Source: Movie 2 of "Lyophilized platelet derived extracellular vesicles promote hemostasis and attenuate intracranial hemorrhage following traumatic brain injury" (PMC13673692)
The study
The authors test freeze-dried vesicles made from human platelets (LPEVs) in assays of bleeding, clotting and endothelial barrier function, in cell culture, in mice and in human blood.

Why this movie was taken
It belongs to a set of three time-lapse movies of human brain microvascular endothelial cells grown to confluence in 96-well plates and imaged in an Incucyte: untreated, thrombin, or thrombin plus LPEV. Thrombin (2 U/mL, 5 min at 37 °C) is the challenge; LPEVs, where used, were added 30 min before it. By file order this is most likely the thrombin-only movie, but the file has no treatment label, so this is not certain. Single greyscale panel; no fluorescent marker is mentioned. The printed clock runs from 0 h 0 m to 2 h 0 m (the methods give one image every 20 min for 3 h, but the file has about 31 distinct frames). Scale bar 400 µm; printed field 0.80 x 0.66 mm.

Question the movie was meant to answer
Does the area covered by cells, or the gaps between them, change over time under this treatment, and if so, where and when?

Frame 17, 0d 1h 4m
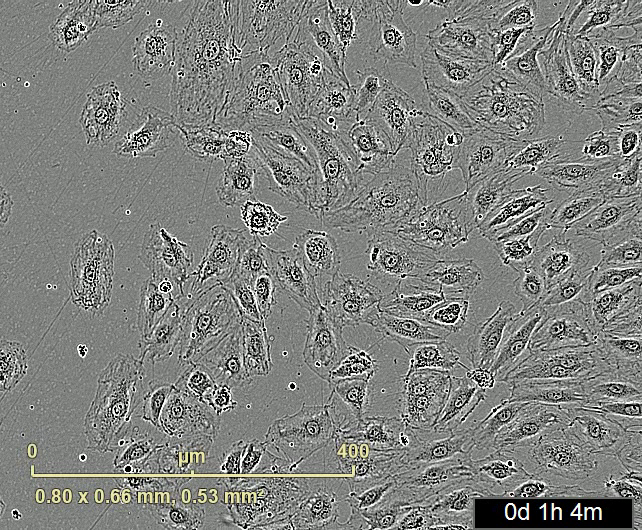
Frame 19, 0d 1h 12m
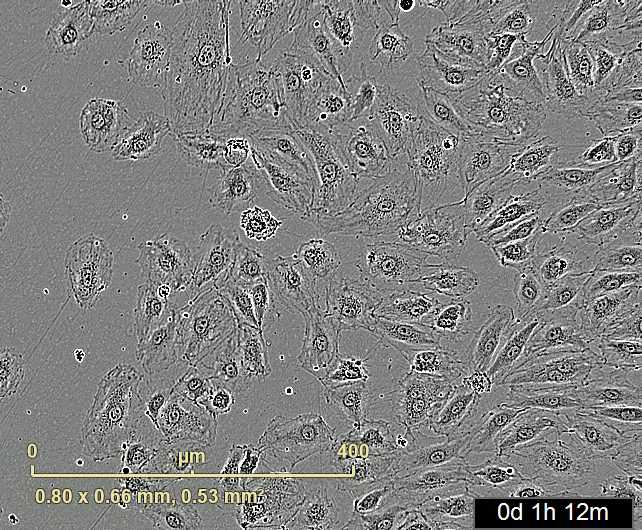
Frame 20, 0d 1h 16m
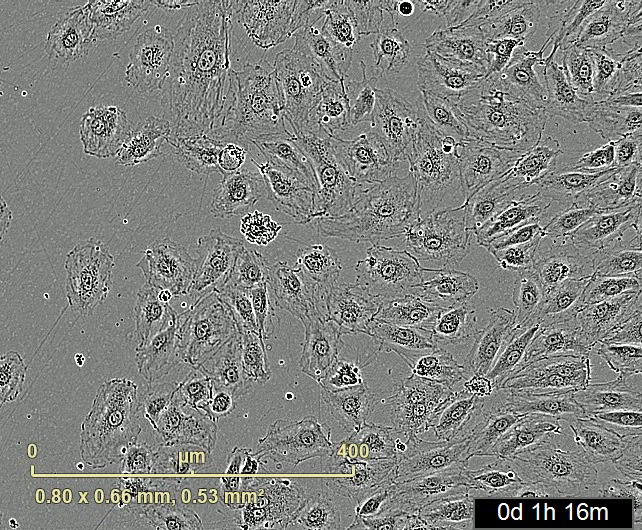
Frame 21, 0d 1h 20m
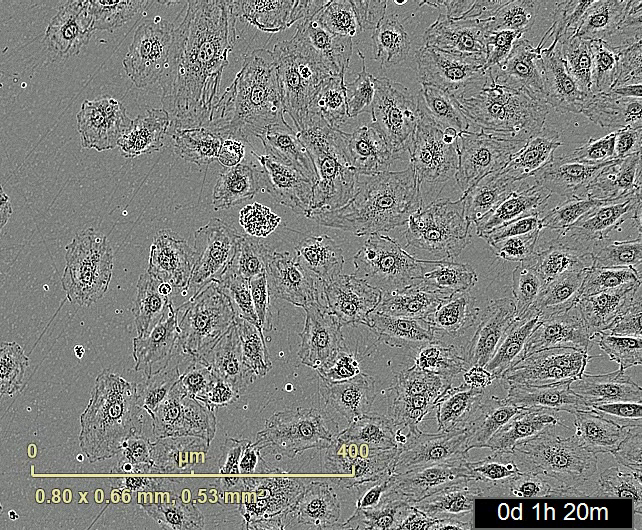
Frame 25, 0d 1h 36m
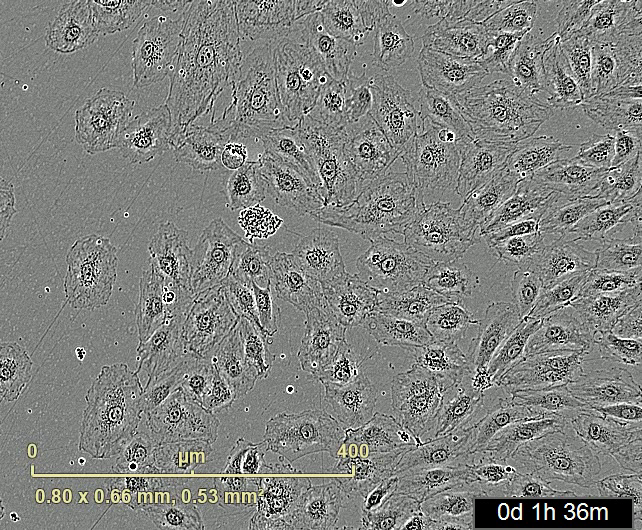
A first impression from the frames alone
A marginal cell rounds, blebs for about 40 min, then respreads almost at once. Seen: the cell was spread early, is rounded by 56 min and covered in blebs from about 1 h to 1 h 36 m. One frame later, at 1 h 40 m, it has begun to flatten, and by 1 h 44 m it is thin, with a nucleus and a pointed extension. Known: cortical myosin pressure drives blebbing, and apoptotic blebbing usually ends in detachment or fragmentation. Inference: the exit is switch-like, far shorter than the blebbing phase, as if the cell crossed an adhesion or tension threshold rather than relaxing gradually. A snapshot at 1 h 20 m would have scored it as dying. Abortive or failed division is a real alternative because about 40 min of rounding resembles mitosis and binucleate cells are present, although I saw no sister cell.

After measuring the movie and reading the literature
A blebbing vessel cell recovers and spreads again
A brain blood-vessel cell that shrinks and boils with surface bubbles for about 40 minutes, as if dying, flattens out again over the next few 4-minute frames; in the movie labelled as thrombin-treated, eight cells bubble at about the same time and at least six of them recover at different times.

What could not be tested comes first. The movies carry no marker for DNA, caspase, myosin or adhesion, and one image every 4 minutes. They can show what the cell does, not why, and not whether a threshold is crossed.

The cell is real, and so is its recovery. It lies in a notch at the sheet's free edge. It starts to pull in at 28 min, is compact by 56 min, and is covered in blebs from 1 h to 1 h 36 m. At 1 h 40 m it is flattening, with residual blebs and one nucleus; at 1 h 44 m it has a thin sheet. A tail on its right persists, which speaks against replacement by a neighbour. Contrast corrected by reference cells reads 0.23, 0.19, 0.08, 0.03 over frames 25-28: quick, but spread over about three frames.

It repeats. In MOESM2, the thrombin movie by its legend, eight cells are blebbing at 40 min. They began at about 16-32 min. Six of eight stop blebbing and at least partly spread, one more probably does, and one is still blebbing at 2 h. I saw none in four untreated frames. Eight cells starting together argues against mitosis; re-spreading argues against death.

The best account is a reversible contractile response in poorly supported cells. Contraction and recovery of the surrounding field are seen. Thrombin as the cause, and Rho-ROCK-myosin as the driver, are inferred.

The 'switch' is the weak part. By eye, four of nine cells change state in one or two frames after about 40-88 min. By measurement only one of nine does (D, 0.33 to 0.06), and in three others focus noise gives a larger one-frame fall elsewhere. Several cells leave through a dark compact or smooth round stage. A fast continuous process fits as well or better. Two compact cells in the main movie do not recover by 2 h.

The main file is probably Movie 3, thrombin plus vesicles, since the other two files are MOESM1 and MOESM2. It starts denser than MOESM2, so fewer blebbing cells cannot be credited to the vesicles.

The source passages found report gap area and barrier function, not blebbing; its figures could not be opened. The nearest paper I opened shows thrombin-induced blebbing in breast cancer cells. What is left is modest: brain endothelial cells that bleb and recover unaided at different times, a warning that a single-time-point 'loss of cell density' can include living cells.

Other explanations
1) Ordinary fast but continuous spreading, sampled every 4 min (about 60%; a rival to the switch only): favoured by the metric in 8 of 9 cells.
2) Handling stress rather than thrombin (about 10%): for, no printed addition time and contraction starts only at 16-28 min; against, not seen in sampled untreated frames, though that well is denser.
3) Mitosis or abortive division (about 3%): against, slow contraction with retraction fibres, one nucleus afterwards, no sister, eight near-simultaneous cases in MOESM2. No DNA dye.
4) Apoptosis of the main cell (about 2%): against, it re-spreads with a nucleus. Not excluded for MOESM2 cell F.
5) Neighbour replacing a detached cell (about 2%): against, same place, persistent tail, half-way state at frame 26.
6) Focus or display artefact (about 1% for the event): against, shape change and unchanged neighbours. Focus noise does limit the timing.

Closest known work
Nearest opened: PMC9016622 (passages): thrombin/PAR1 induces dynamic blebbing in MDA-MB-231 breast cancer cells, attenuated by gentle compression or Yoda1. Same: thrombin, non-lethal blebbing that can be reversed. Left as new: brain endothelial cells, and recovery by re-spreading without an added agent, at different times in different cells.
PMC4320108 (opened, passages): thrombin reduces lamellipodia in HUVEC. Same: agonist and cell class. Differs: confluent monolayer, no blebbing cells in passages read.
Abstracts only, not opened: PMC7339229 (endothelial blebbing from a microtubule drug through FAK and Rho/ROCK/MLC2); PMC4328143 (contractility triggers a stochastic, reversible switch to stable-bleb migration in zebrafish progenitors); PMC2581916 (phases of fibroblast spreading with a fast middle phase); PMC4807848 (rounded cells store surface in bleb-like protrusions).

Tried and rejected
Whole-frame high-contrast counts and intensity-threshold tracks follow focus and do not separate dark rounded cells from blebbing ones, so state and exit frames were read by eye by one reader, unblinded. Automatic footprint area merged cells and missed thin sheets; not used. The fixed-disc metric confirms the main cell's and D's falls but does not mark B, C or E's exits as their largest one-frame change. Comparison cells were hand-picked and several contracted transiently, so a contrast between blebbing and non-blebbing recovery is not claimed. In main, two other compact, granular cells (raw x about 355, y about 360, and x about 482, y about 378) stay compact to the end; they are not counted as recoveries and show that not every compact cell recovers in 2 h. An LPEV effect is not claimed: one field each, unmatched density.

